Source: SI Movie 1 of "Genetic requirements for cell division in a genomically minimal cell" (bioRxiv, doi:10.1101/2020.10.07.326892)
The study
The authors work with mycoplasmas, bacteria without a cell wall, that carry synthetic genomes. They film strains with full-length or reduced genomes growing in microfluidic chambers, and add or delete genes to find which ones affect cell shape and division.

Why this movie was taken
It shows JCVI-syn1.0, the parent strain with a nearly wild-type Mycoplasma mycoides subspecies capri genome, as the reference for the reduced-genome strains. The cells are in a growth chamber about 3 µm deep, sheltered from shear flow, that exchanges medium by diffusion with a deeper channel perfused with fresh SP4 medium at 37 °C. Cells can diffuse freely in the chamber. Top panel: phase contrast; the bright and dark outline is the chamber wall. Bottom panel: the same field in fluorescence, constitutively expressed mCherry, a marker for cytoplasmic protein; whether the display brightness is constant over time is not stated. The printed clock runs from 0.0 to 13.5 h over 28 frames, about 30 min apart. Scale bar 5 µm.

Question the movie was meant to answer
How do cells of this strain grow and propagate when sheltered from flow, and what are their size, shape and arrangement over time?

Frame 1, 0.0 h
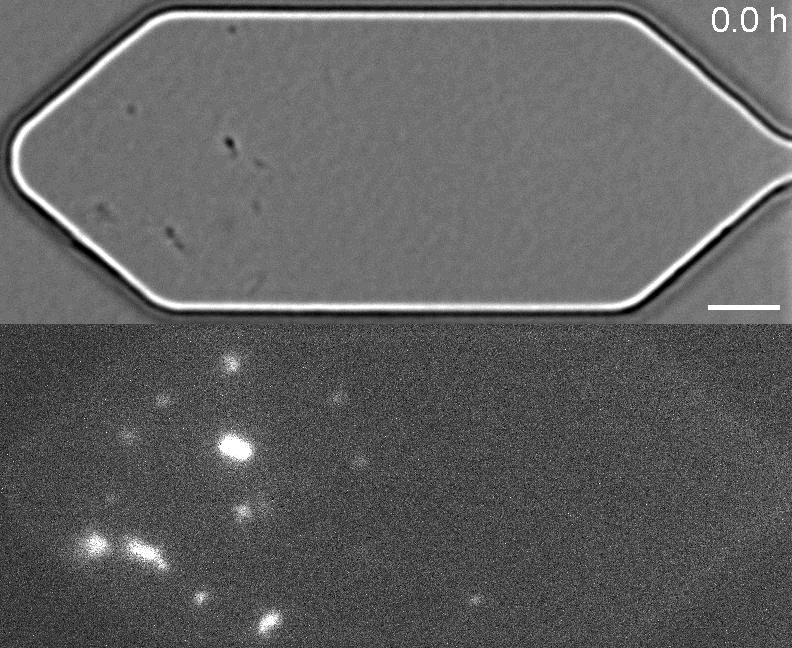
JCVI-syn1.0 is a mycoplasma running on a nearly wild-type *M. mycoides* genome. Each cell is cytoplasm enclosed by a single membrane, with no peptidoglycan wall to impose a shape or guide a septum. Its size and form therefore depend on membrane synthesis, cytoplasmic growth and division proteins; the genome retains ftsZ and other genes that the reduced strains may lack. Mycoplasmas take sterols, fatty acids, amino acids and nucleotide precursors from rich medium, here by diffusion, probably through the narrow neck of the chamber. Sheltered from shear, daughters can stay attached or drift apart, so the movie tests whether this reference strain propagates as small, separate cells.

At the start the population is sparse: roughly a dozen mCherry-positive objects, nearly all toward the closed end, leaving most of the chamber empty. Many are faint submicron specks in phase contrast, consistent with single cells, some out of focus within the 3 µm depth. A few brighter, elongated bodies, including a short row of dark dots, are probably dividing pairs or small chains still joined. Several cells sit at slightly different places in the two channels, and the offsets differ from cell to cell, suggesting that they diffused between exposures. Growth cannot yet be judged.

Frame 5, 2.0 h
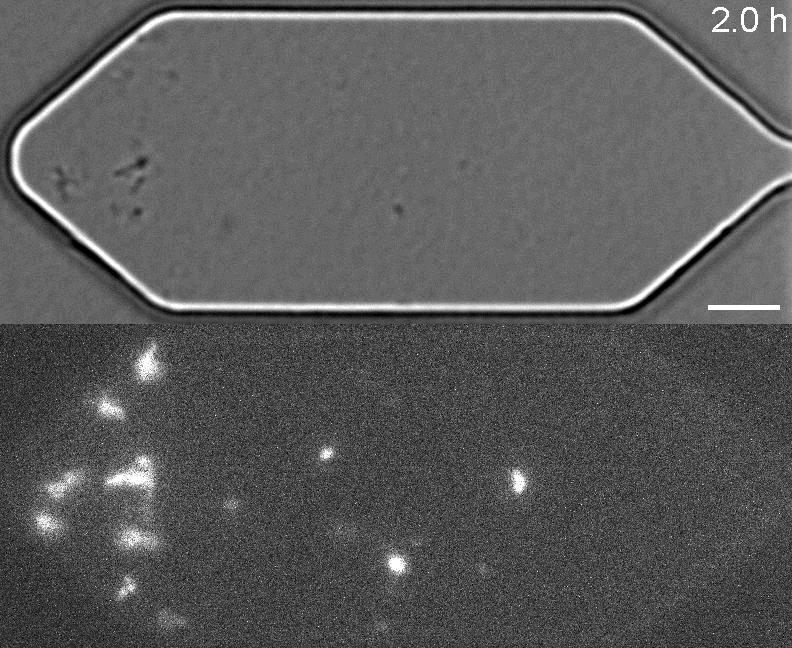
The cells are probably beginning to multiply, with some daughters staying joined after division. Near the closed end, several mCherry-positive bodies are now groups with two or more lobes, and phase contrast resolves small angled or branched chains of submicron dark units. Without a wall to align the division plane, successive divisions could leave daughters linked at varied angles, though collisions and adhesion could build similar groups. Thin, gently curved strands about 3-5 µm long appear at 1.0 and 1.5 h, with similarly long mCherry bodies, and are not recognizable at 2.0 h. They are probably chains of undetached daughters or short filaments that later broke or turned; smearing by cells moving during the exposure is also possible.

The number of separate objects has risen little, so any increase is mainly within the groups, and brightness alone cannot establish growth. Objects change position and arrangement at every half-hour step, so lineages cannot be followed, and the very bright compact body seen in the first hour cannot be traced to a later group. A few small cells or pairs now lie mid-chamber, consistent with diffusion. Most groups remain near the closed end; why is unclear, but weak adhesion or slower diffusion of larger groups could contribute.

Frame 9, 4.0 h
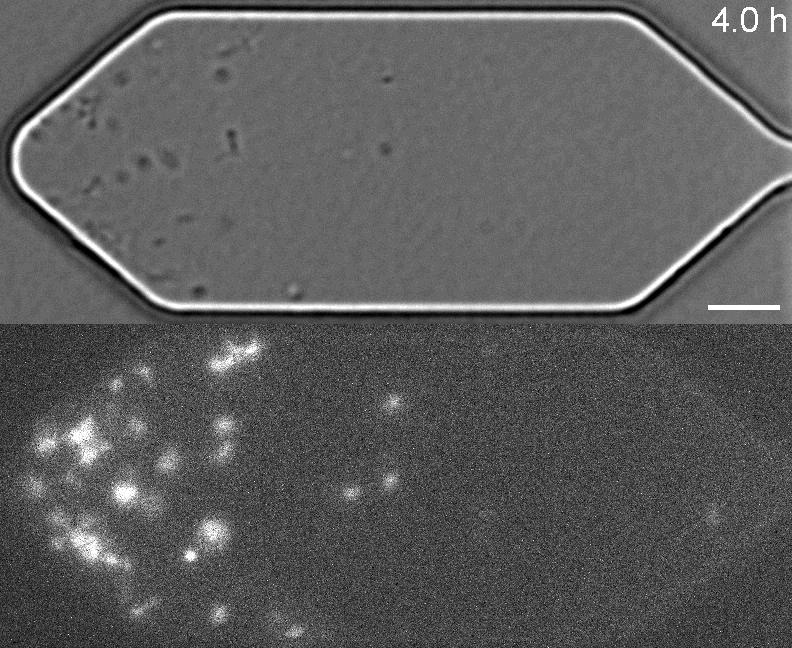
The JCVI-syn1.0 population is now multiplying more clearly, and division is probably yielding free cells as well as joined groups. Separate mCherry-positive objects have roughly doubled to about 30, with phase contrast showing more scattered submicron dots, pairs and short chains. Total mCherry, corrected for the changing display, is only about 2.8 times its starting value, so the first 4 h average a doubling in nearly 3 h. In bulk culture this genome supports a doubling in about 1 h [PMC6609329]; recovery after loading or early loss through the neck could explain the slow start. The estimate assumes a constant exposure and is crude at the start, where the brightest body is clipped.

The individual units remain small, so growth is going into more cells rather than visibly larger ones; the broad, soft-edged spots are probably out of focus. No group persists recognizably and simply enlarges. Their changing outlines suggest loose attachments, with daughters separating and cells perhaps re-associating, although tumbling would look similar. Most cells still occupy the closed end, probably because the founders were there and diffusion has not evened them out, with weak adhesion a possible contributor.

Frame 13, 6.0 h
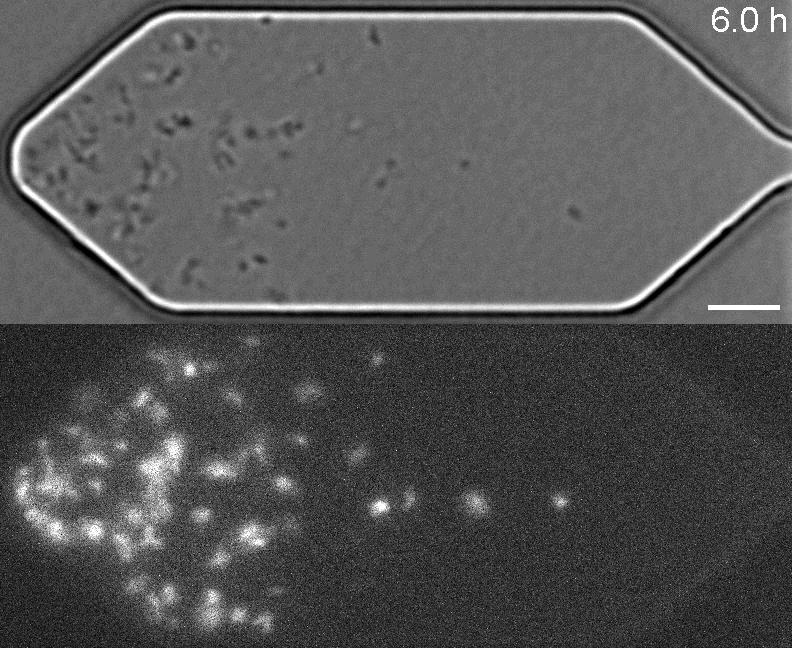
The JCVI-syn1.0 population is now multiplying fast by adding small cells. Separate mCherry-positive bodies have risen from about 30 to about 55, while total mCherry, corrected for the changing display, has grown about 2.5-fold in two hours. Objects thus undercount the growth, probably because many hold several joined or overlapping cells. Phase contrast still shows submicron dots, pairs and short bent chains, with no swollen cells or long filaments, so division is probably keeping pace with growth. The groups are rearranged at every time point, and none enlarges as a fixed colony, which supports loose, temporary attachments.

Occupancy now reaches further from the closed end, with a few cells mid-chamber, yet the strong bias persists. My earlier suggestion that diffusion had not evened out the founders now looks weak: free cells this small should cross the roughly 50 µm chamber in about an hour or less. The reduced strains JCVI-syn3.0 and JCVI-syn3A gather at the same closed end in their own movies, so the bias probably belongs to the chamber rather than to this strain. A slight drift as water permeates the device walls, or a tilt, could do it; firm adhesion fits poorly with the constant rearrangement.

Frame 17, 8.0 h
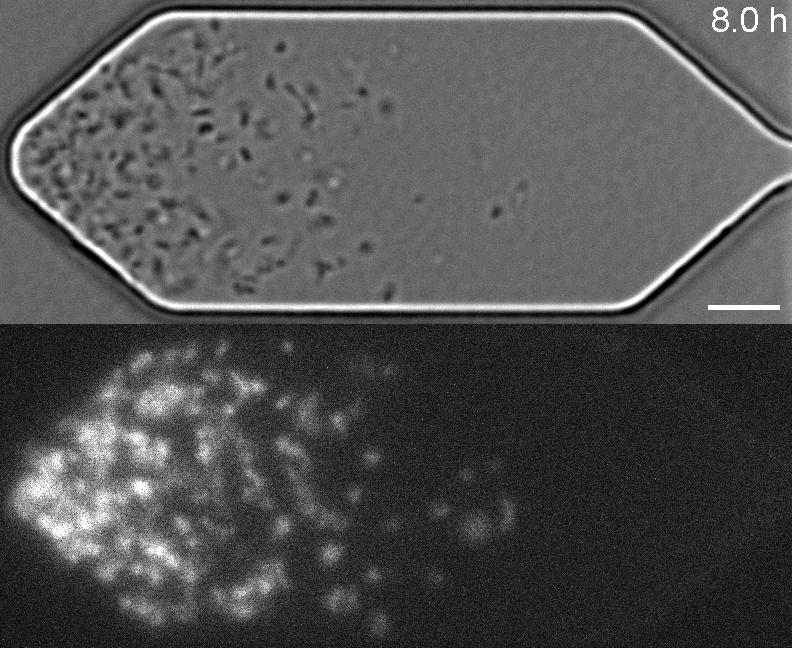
The JCVI-syn1.0 population is still growing by making more small cells, with no sign of slowing. Phase contrast shows well over 100 dark units, at least twice as many as at 6.0 h, though overlap through the chamber depth now makes mCherry-positive bodies merge and prevents a firm count. Total mCherry, corrected for the display, has risen about 3.7-fold since 6.0 h; over the four hours since 4.0 h it doubles about every 1.2 h, close to the 1 h known for this strain in bulk [PMC6609329]. Few cells can therefore be leaving. Individual units remain submicron dots, pairs and short bent chains, so division still appears to match growth. A few thin or curved mCherry strings, some several microns long, appear beyond the dense zone; they could be chains of joined daughters, but chance alignment or motion blur is possible, and none can be followed.

Cell density rises throughout the closed end and falls toward the neck. Outlying cells reached far along the chamber at 6.5 h, were nearly absent by 7.0-7.5 h, then reappeared mid-chamber. That turnover supports mobile cells whose diffusion is opposed by something like a weak drift or tilt, rather than an adherent, expanding colony. The display darkens as cells accumulate, so apparent brightness does not report mCherry per cell.

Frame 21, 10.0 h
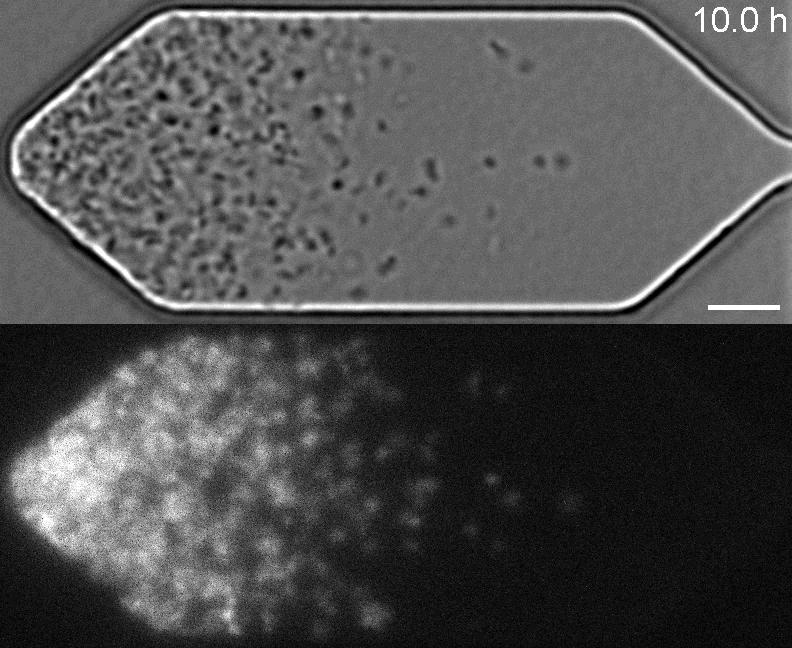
The JCVI-syn1.0 population is still multiplying, and it is packing the closed end more evenly. Phase contrast resolves more than 200 dark units, but comparing total mCherry with that of isolated bodies suggests that over a thousand are present, most hidden by overlap. The crowded zone reaches roughly 22 µm from the tip, up from about 14 µm at 8.0 h. The mCherry gaps between groups fill in step by step until the signal is nearly continuous, because cells overlap through the chamber depth; that merging is not fusion or cell enlargement. Where units can be resolved they are still submicron dots, pairs and short chains, so division still appears to keep up. A few thin strings appear near the sparse edge at 8.5 and 9.5 h, but none persists.

The edge remains graded, with a few scattered cells beyond it, as expected if growing numbers of mobile cells spread outward against a weak bias. Crowding probably adds some outward displacement. Small nutrients should diffuse this far within seconds, so supply is probably not yet limiting, although local growth rates cannot be measured here.

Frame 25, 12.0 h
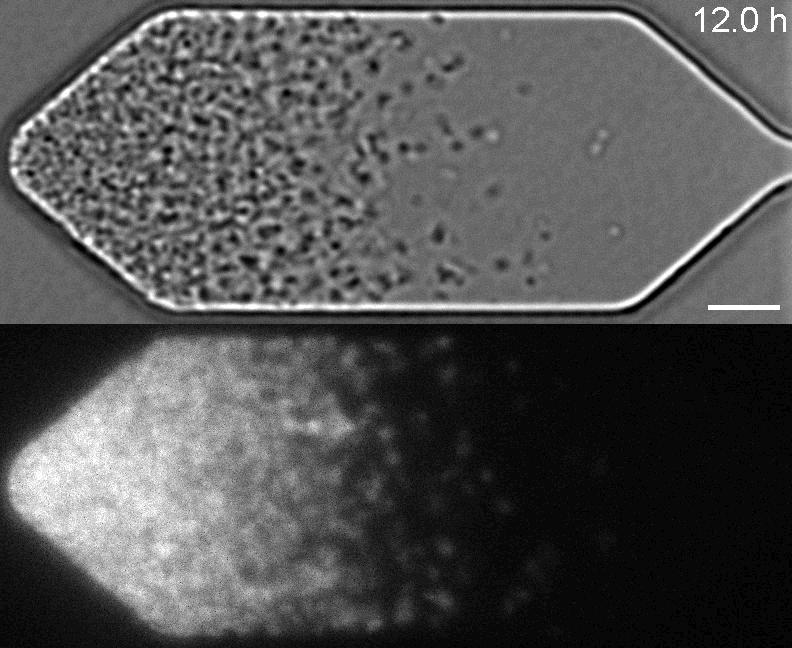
The JCVI-syn1.0 cells are still multiplying, and the added cells mostly increase density behind a slowly advancing edge. The crowded zone moves from about 22 to 26 µm from the tip, while mCherry loses its remaining gaps there and becomes nearly uniform because cells overlap in depth. The phase-contrast signal from cells has about doubled since 10.0 h, slower growth than at 4-8 h if taken literally, but crowding itself weakens this measure, so real slowing is not shown.

The cells are probably not jammed: even near the tip, no arrangement survives from one time point to the next. In the movie of JCVI-syn3.0, whose large cells fill the same kind of chamber, packed cells keep recognizable positions over half an hour. The small, mostly separate cells of this strain thus still exchange places when crowded. Loose cells come and go mid-chamber while the edge stays graded, as expected if random motion balances a weak bias toward the closed end. In such a balance, each doubling would shift the edge only modestly.

Resolvable cells are still small dots, pairs and short chains, so division keeps pace. A curved mCherry string at 11.0 h and a bright cluster near the edge at 12.0 h do not establish filamentation. The few pale mid-chamber cells in phase contrast are probably out of focus, not swollen or lysed.

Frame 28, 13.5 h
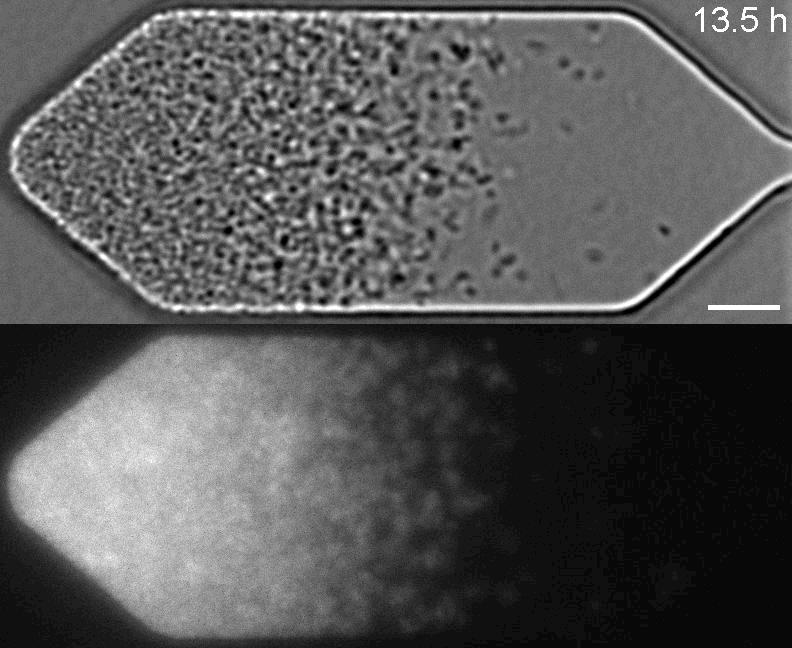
The JCVI-syn1.0 cells are still multiplying as the movie ends, and the population now extends as well as thickens. The crowded zone advances from about 26 to 33 µm from the tip, somewhat faster than over the previous two hours. Crowding near the tip may be sending more of the added cells outward, which would make my expectation of only modest edge shifts too restrictive, but the graded edge is too imprecise to prove acceleration.

The mCherry signal there is nearly featureless because cells overlap in depth. The phase-contrast grain near the tip is also finer, about 0.41 µm across against 0.57 µm at 8.0 h, while near the sparse edge it stays close to 0.58 µm. Overlap alone should not refine the grain, since randomly superposed cells keep the grain of single ones. Crowded cells holding a more even spacing is the likelier cause; smaller cells near the tip cannot be excluded. Outlying cells scatter far along at 12.5 h, are fewer at 13.0 h, and one lies near the neck at 13.5 h, again suggesting free movement against a weak bias. Bright mCherry clusters near the edge at 12.0 and 12.5 h lie about 8 µm apart and cannot be matched; none stands out at 13.5 h, so no lasting aggregate is seen.

Resolvable cells remain submicron dots, pairs and short chains: over 13.5 h, growth has mainly made more small cells, not giants or persistent filaments.

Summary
JCVI-syn1.0 cells have no peptidoglycan wall, so membrane synthesis, cytoplasmic growth and division proteins must together keep them small. Medium reaches them by diffusion through the neck, and daughters are not sheared apart. At 0.0 h about a dozen mCherry-positive objects, single cells and probable joined pairs, lay mostly toward the closed end. There were about 30 objects by 4.0 h, about 55 by 6.0 h, more than 100 dark units in phase contrast by 8.0 h, and probably over a thousand, mostly overlapping, by 10.0 h. Total mCherry, corrected for the changing display, grew slowly at first, then doubled about every 1.2 h from 4.0 to 8.0 h. Groups changed at every time point, and none grew as a fixed colony, so attachments are probably loose. The crowded zone extended about 14 µm from the closed tip at 8.0 h, 22 µm at 10.0 h and 33 µm at 13.5 h, behind a graded edge. Even there cells kept exchanging places. Growth was still adding cells at the end, without visible giants or persistent filaments; thin strands a few microns long appeared but could not be followed.

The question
The movie answers this largely at the level of the population. Sheltered from flow, this strain propagates as submicron dots, pairs and short, sometimes bent chains that keep rearranging; resolvable cells stay about the same size. The frames at 4.0, 8.0 and 10.0 h show this best, and those at 10.0 and 13.5 h show a dense population, graded toward the neck, made of small cells. Exact size and shape remain near the resolution limit, and overlap hides individuals near the tip late on. The doubling time of about 1.2 h is for total mCherry and assumes a constant exposure; the phase-contrast signal gives the same value. Half-hour intervals prevent lineage tracking, so I saw no division from start to finish and cannot say how long daughters stay joined.

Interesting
1. Cells stay concentrated at the closed end for 13.5 h, although free cells should cross the chamber in about an hour or less. JCVI-syn3.0 and JCVI-syn3A gather there too, so the cause is probably the chamber: weak drift through permeable walls or tilt, with transient adhesion less likely. I am confident of the bias, not its cause. Tracer beads, non-growing cells and a rotated device would separate these.

2. Growth starts slowly: total mCherry needs nearly 3 h per doubling in the first 4 h, then about 1.2 h, near the 1 h known in bulk [PMC6609329]. Recovery after loading or early loss through the neck could explain this. Confidence is moderate for the change and low for the cause. Imaging the neck and tracking cells every minute or so would test it.

3. Phase-contrast grain is finest near the tip at 13.5 h, about 0.41 µm against 0.57 µm at 8.0 h. Overlap in depth alone should leave it unchanged. More even spacing of crowded cells is likeliest, but cells there might be smaller if crowding limits growth. Confidence in a real size change is low. A membrane dye with confocal imaging, or a shallower chamber, would tell.

